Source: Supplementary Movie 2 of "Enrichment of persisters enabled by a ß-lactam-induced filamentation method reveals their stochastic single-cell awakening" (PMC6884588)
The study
The authors work on persisters, the rare bacteria in a genetically susceptible population that temporarily withstand antibiotics. They test a way to collect candidate persisters from Escherichia coli: an early exponential-phase culture is treated with cephalexin (50 µg/ml, 1 h), a ß-lactam that targets the cell-division protein PBP3 (FtsI), then passed through a filter with 5 µm pores, which lets short cells through and holds back long ones. The filtrate is centrifuged and washed to remove the drug.

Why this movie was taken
It is a check on the isolated cells. E. coli (K-12 MG1655, the strain used unless stated otherwise) collected this way were placed on an agarose pad with rich medium (Mueller-Hinton broth) and cephalexin again (50 µg/ml), at 37 °C. Single panel, 60x objective, no fluorescent marker; cells look dark on a grey background (probably phase contrast, not stated). The printed clock runs from 10 to 330 min over 33 frames, about 10 min apart. Scale bar 20 µm.

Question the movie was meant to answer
What happens over time to the shape, size and number of the isolated cells when they are exposed to cephalexin again?

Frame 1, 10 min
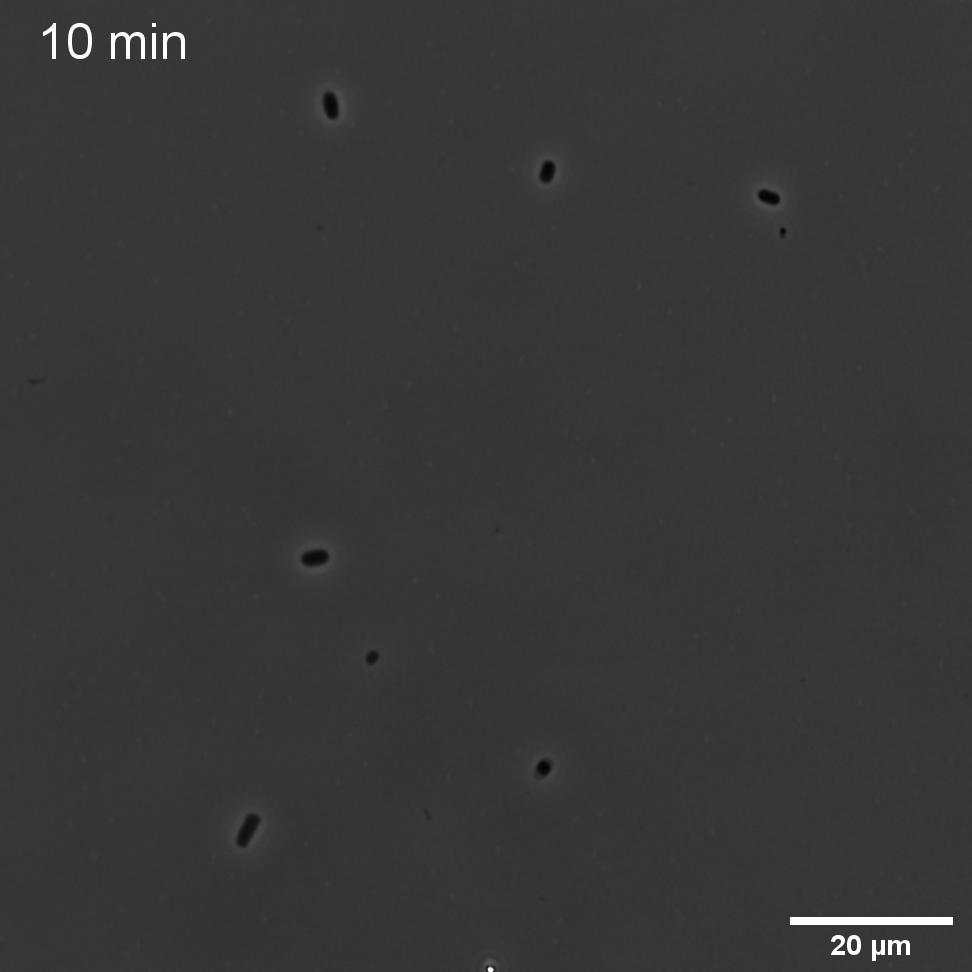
Escherichia coli grows by inserting new peptidoglycan along its side wall, then divides when FtsZ assembles a midcell ring that recruits PBP3 (FtsI), the transpeptidase that crosslinks the septal wall. Cephalexin blocks PBP3 but largely spares side-wall elongation, so in other work growing, susceptible cells become long undivided filaments and eventually lyse, often by bulging near blocked division sites. A cell that is not growing has little for the drug to corrupt, so shortness after an hour of cephalexin is a sign of arrested or slow growth, and that is what the 5 µm filter selects. Renewed drug in rich, warm medium now tests whether these cells stay arrested or resume growth, in which case they should filament without dividing.

At 10 min the survivors of filtration are sparse, separate and short: five plain rods of roughly 2.4–4.1 µm, four of them near 3 µm or less, with no filament, constriction or bulge. They are dark and sharply outlined, the longest a little paler than the rest, which is consistent with intact, dense cytoplasm but does not prove viability. Two smaller bodies, under about 2 µm, are less typical: one is paler, and the other has dense content drawn to one side with a paler end, perhaps a damaged or plasmolysed cell. The tiny speck beside one rod is probably debris or a minicell. One frame cannot distinguish dormant, dead and slow-growing cells.

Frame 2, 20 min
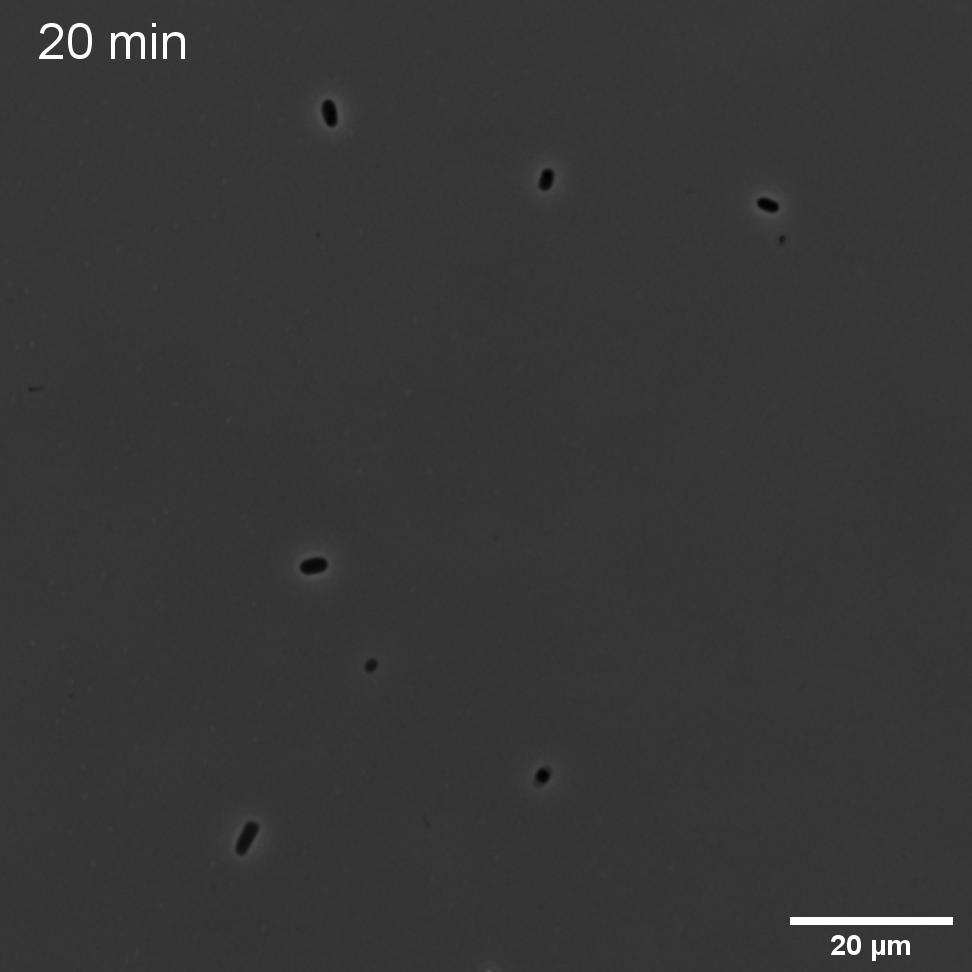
The isolated cells have not resumed measurable elongation in their first ten minutes back under observation: all five rods keep their length and width, and none constricts, bulges or lyses. This is informative because E. coli growing freely in rich broth at 37 °C typically doubles its mass in roughly 20–25 min. Since cephalexin leaves side-wall synthesis running, a 4 µm rod at that pace should have gained more than 1 µm by now, which would be visible here.

So these cells are probably either still arrested or in a lag, rebuilding ribosomes and metabolism before wall growth restarts. Slow growth below the resolution of one interval, or death without lysis, would look the same. The rods stay dense, so there is no sign of gross leakage. The two smaller bodies are also unchanged: one remains pale and the other keeps its dense core and paler end, which argues against rapid recovery from plasmolysis.

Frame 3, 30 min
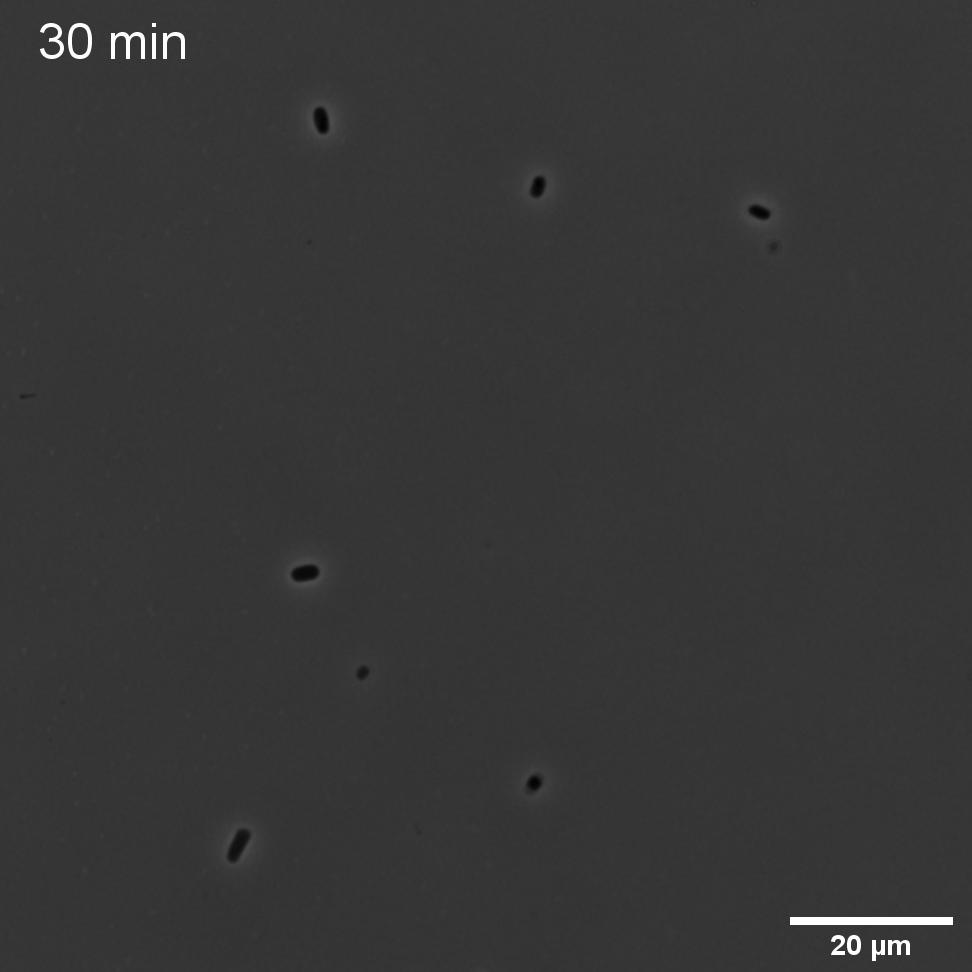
The isolated cells remain arrested at 30 min. All five rods keep their length, width and dense interior, and none constricts, bulges or lyses. They have all shifted together by about a micrometre, which is stage or pad drift rather than motility.

The absence of growth now spans 20 min. In the companion recording of susceptible cells on the same kind of cephalexin pad, filaments double in length in about 40 min, so a 4 µm rod keeping that pace would now be nearing 6 µm. A gain of about 0.3 µm should be detectable, so any steady growth would have to be slower than roughly one doubling in three hours. That makes ordinary slow growth less likely and leaves a long lag, deeper dormancy or death with an intact envelope. Without side-wall growth or septum building, blocking PBP3 probably does these cells little harm, so their survival so far does not imply resistance. The pale body and the one with off-centre content also stay as they were.

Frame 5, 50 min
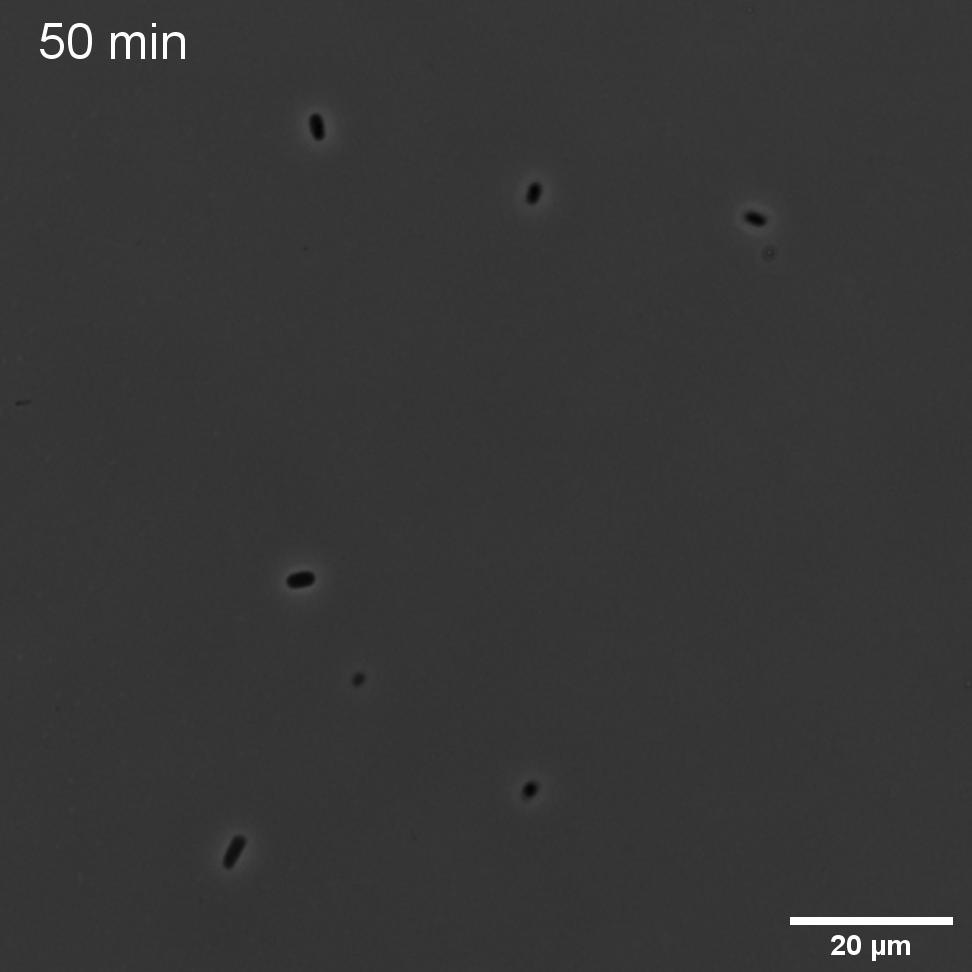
The isolated cells are still arrested at 50 min: all five rods keep their length and width, with no constriction, bulge or lysis, and the two smaller bodies also persist. Forty minutes of observation is long enough for susceptible cells in the companion recording, on the same kind of cephalexin pad, to double in length, so a 4 µm rod with blocked PBP3 growing like them would be a filament of about 8 µm. A gain of about 0.3 µm should still be detectable, so any steady elongation must now be slower than roughly one doubling in six hours.

A brief lag after washing therefore looks less likely, though a long one remains possible. The rods probably have little side-wall synthesis under way and no active septum for cephalexin to disrupt. Their dense interiors fit an intact envelope, but dormant cells and dead, unlysed cells still look alike. The slight softening of some outlines and the fading of the speck beside one rod fit a small focus shift rather than leakage.

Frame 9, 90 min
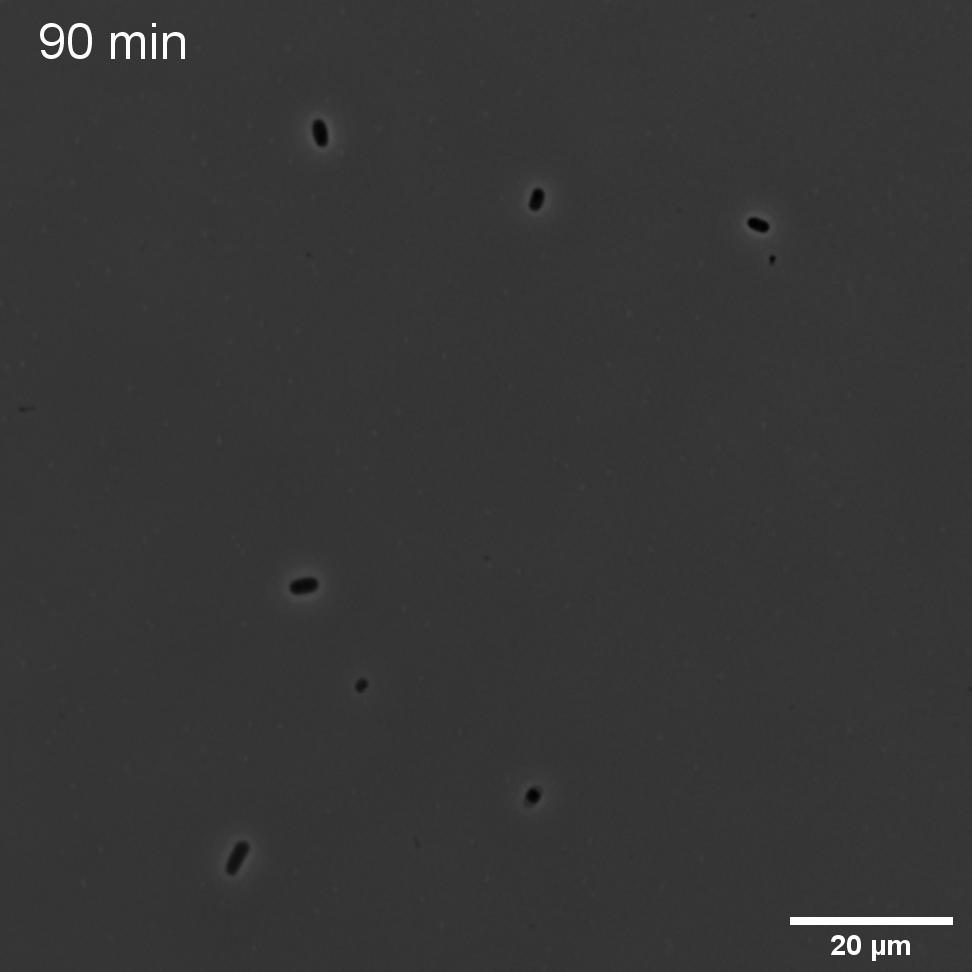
The isolated cells stay arrested through 90 min: all five rods keep their length, width and dark interior, and none constricts, bulges or lyses. Over the same 80 min, susceptible cells in the companion recording on cephalexin lengthen almost fourfold, so a 4 µm rod growing like them would now be a filament of about 15 µm. Any steady elongation would now have to be slower than about one doubling in 13 hours.

In other work, growing E. coli of this strain start to bulge after about an hour in the same dose of cephalexin and then lyse [PMC8372035], so intact outlines fit envelopes with too little wall synthesis for the drug to corrupt. Deep dormancy and death without lysis remain equally open, since only regrowth would separate them. The pale body and the one with off-centre content are also unchanged. The speck beside one rod is sharp again, which supports the earlier reading that its fading was a focus shift.

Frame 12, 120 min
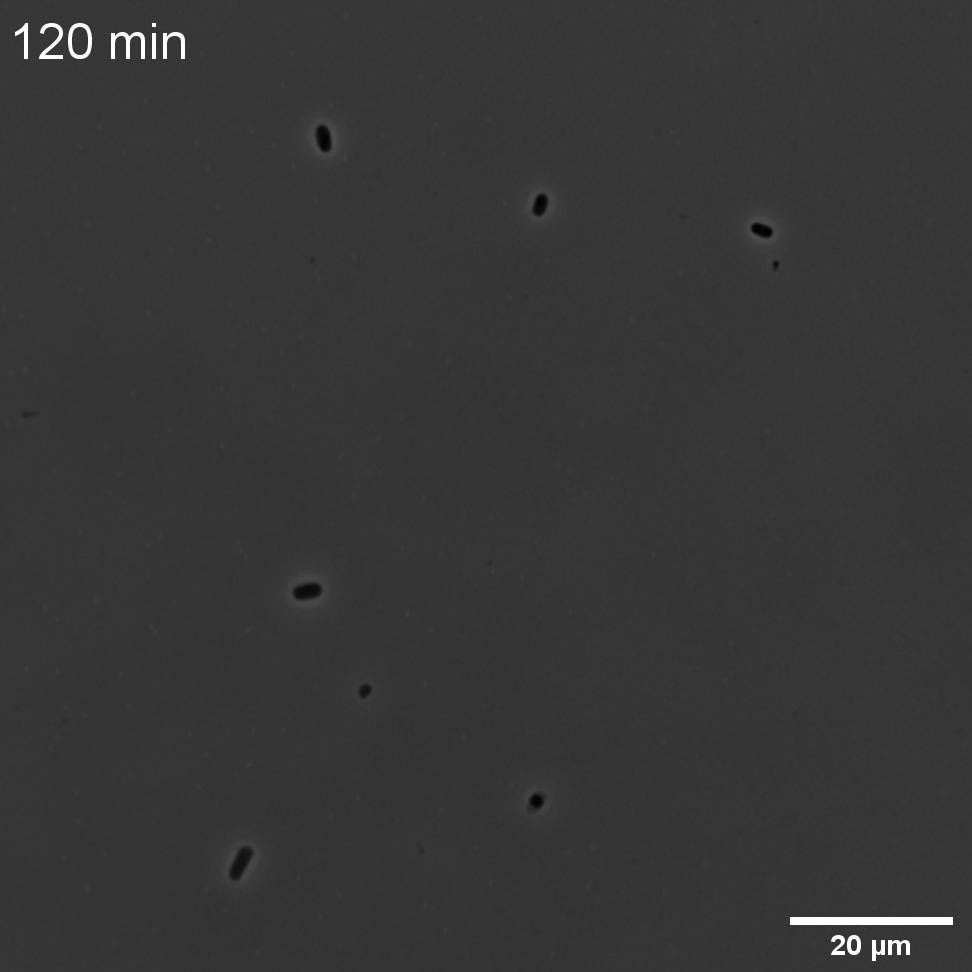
The isolated cells stay arrested through 120 min. All five rods keep their length, width and interior contrast without constricting, bulging or lysing, and the two smaller bodies also persist. The small displacement shared by every cell is drift. With the same detection limit of about 0.3 µm, 110 minutes without elongation puts any steady growth slower than roughly one doubling in 17 hours.

The block probably lies inside the cells. The pad supplies rich medium at 37 °C, and cephalexin by itself normally stops septation while side walls keep extending, so neither starvation nor PBP3 inhibition readily explains the halt. Low translation or energy, or damage from the first treatment, could. This field has no growing cell of its own as a check, but in the companion recording susceptible cells on the same kind of pad are long filaments by 120 min and the first have emptied to pale ghosts, so such pads support growth and the drug works on them. The isolated rods show that wall-cutting enzymes have not breached their envelopes, but dormancy and death without lysis still look the same.

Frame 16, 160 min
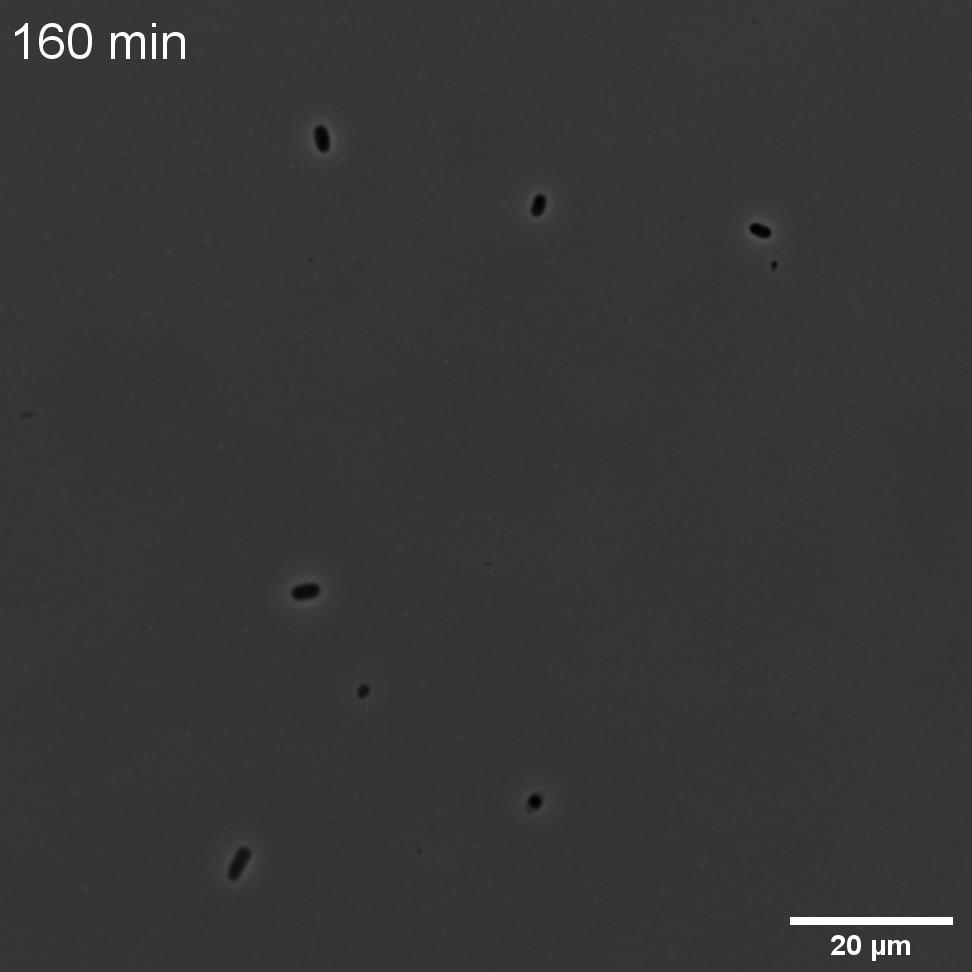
The isolated cells did not visibly change between 120 and 160 min: all five rods keep their length and width, none constricts, bulges or lyses, and the two smaller bodies persist. With the same 0.3 µm limit, 150 minutes without elongation means any steady growth is slower than roughly one doubling a day. The side walls show no net expansion, although balanced insertion and removal of peptidoglycan would leave cell size unchanged.

In other work, persisters freed of ampicillin resume growth at different times, at a rate that rises as time passes [PMC10090945]. Under cephalexin a waking cell should give itself away by filamenting. None of these five has done so, but with so few cells, even a population in which a sizeable minority wakes by now could look like this. The longest rod remains slightly paler than the shorter ones. It may hold less dry mass or sit differently in focus, but its contrast is steady, so it shows no sign of progressive leakage. Dormancy and death without lysis remain unresolved.

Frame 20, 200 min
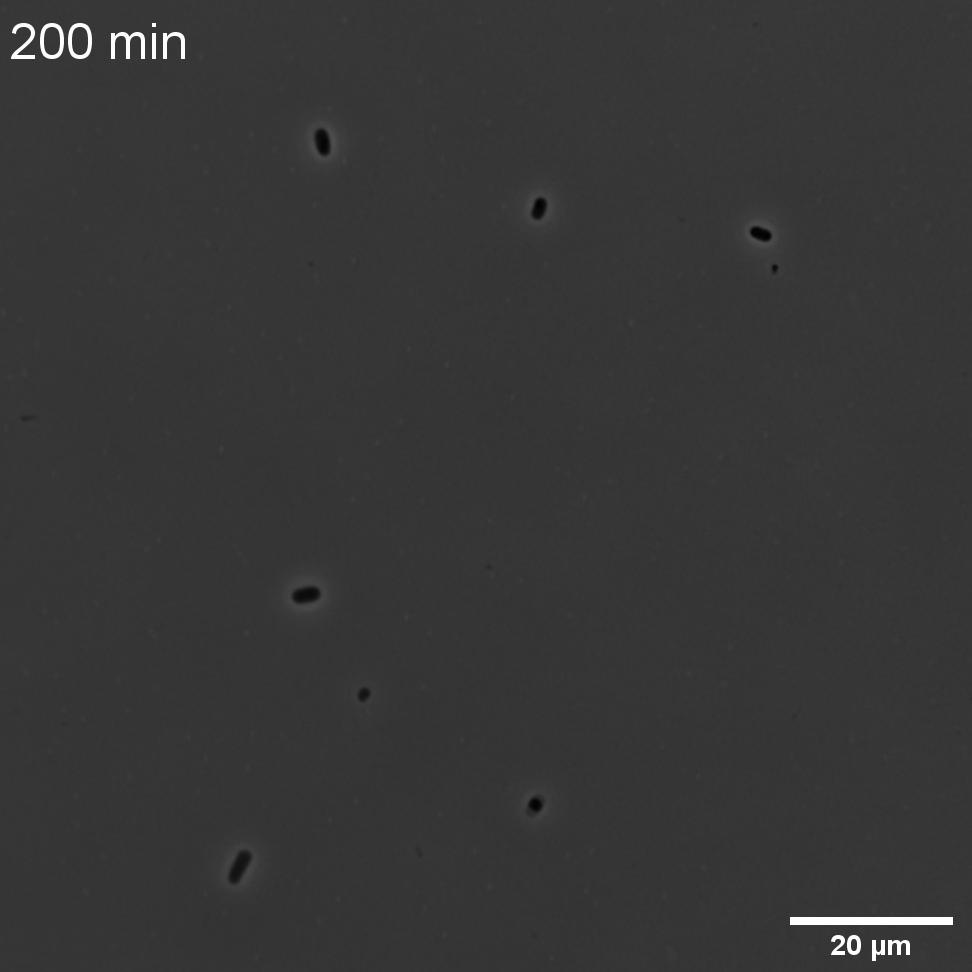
The isolated cells stay arrested from 160 to 200 min: all five rods keep their length and width, with no constriction, bulge or lysis, and their contrast is steady. Both smaller bodies persist, and the one with off-centre content still has its paler end. In other work, living *E. coli* regain volume after an osmotic shock mostly within 15–20 min, with a slower phase of several hours after large shocks [PMC3325977]. More than three hours without recovery in rich medium makes that cell more probably damaged or dead than reversibly plasmolysed.

Any peptidoglycan turnover in the rods is balanced enough to leave cell size unchanged and is not causing visible envelope failure. The cells thus still avoid both filamentation and lysis, the two outcomes expected if growth resumed under PBP3 inhibition. Whether they are dormant or dead without lysis cannot be told from shape; regrowth after drug removal would be needed to show viability.

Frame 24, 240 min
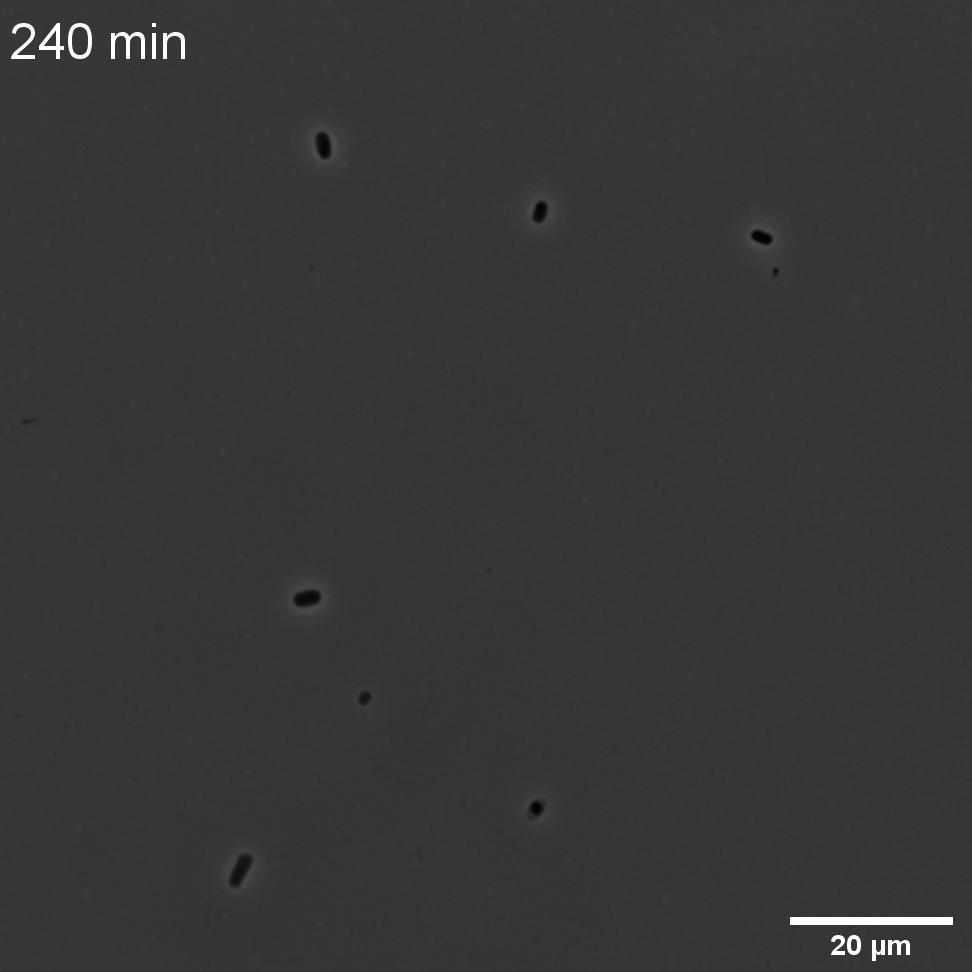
The isolated cells stay arrested from 200 to 240 min. All five rods keep their length, width and contrast without constricting, bulging or lysing, and the two smaller bodies persist unchanged, so cell number is constant too. With the same 0.3 µm limit, any steady growth of a 4 µm rod since the first frame would have to be slower than roughly one doubling in a day and a half.

The constant number also argues against ordinary resistance. A mutant with drug-insensitive PBP3, or one that destroys or excludes cephalexin, should have grown and divided into a microcolony on this rich pad, and no cell has done so. These cells more likely avoid visible damage because they are not growing, so the blocked septal enzyme has little work to corrupt. That fits persister-like tolerance, but cells already dead with intact envelopes would behave the same way, and neither state can be assigned to any rod.

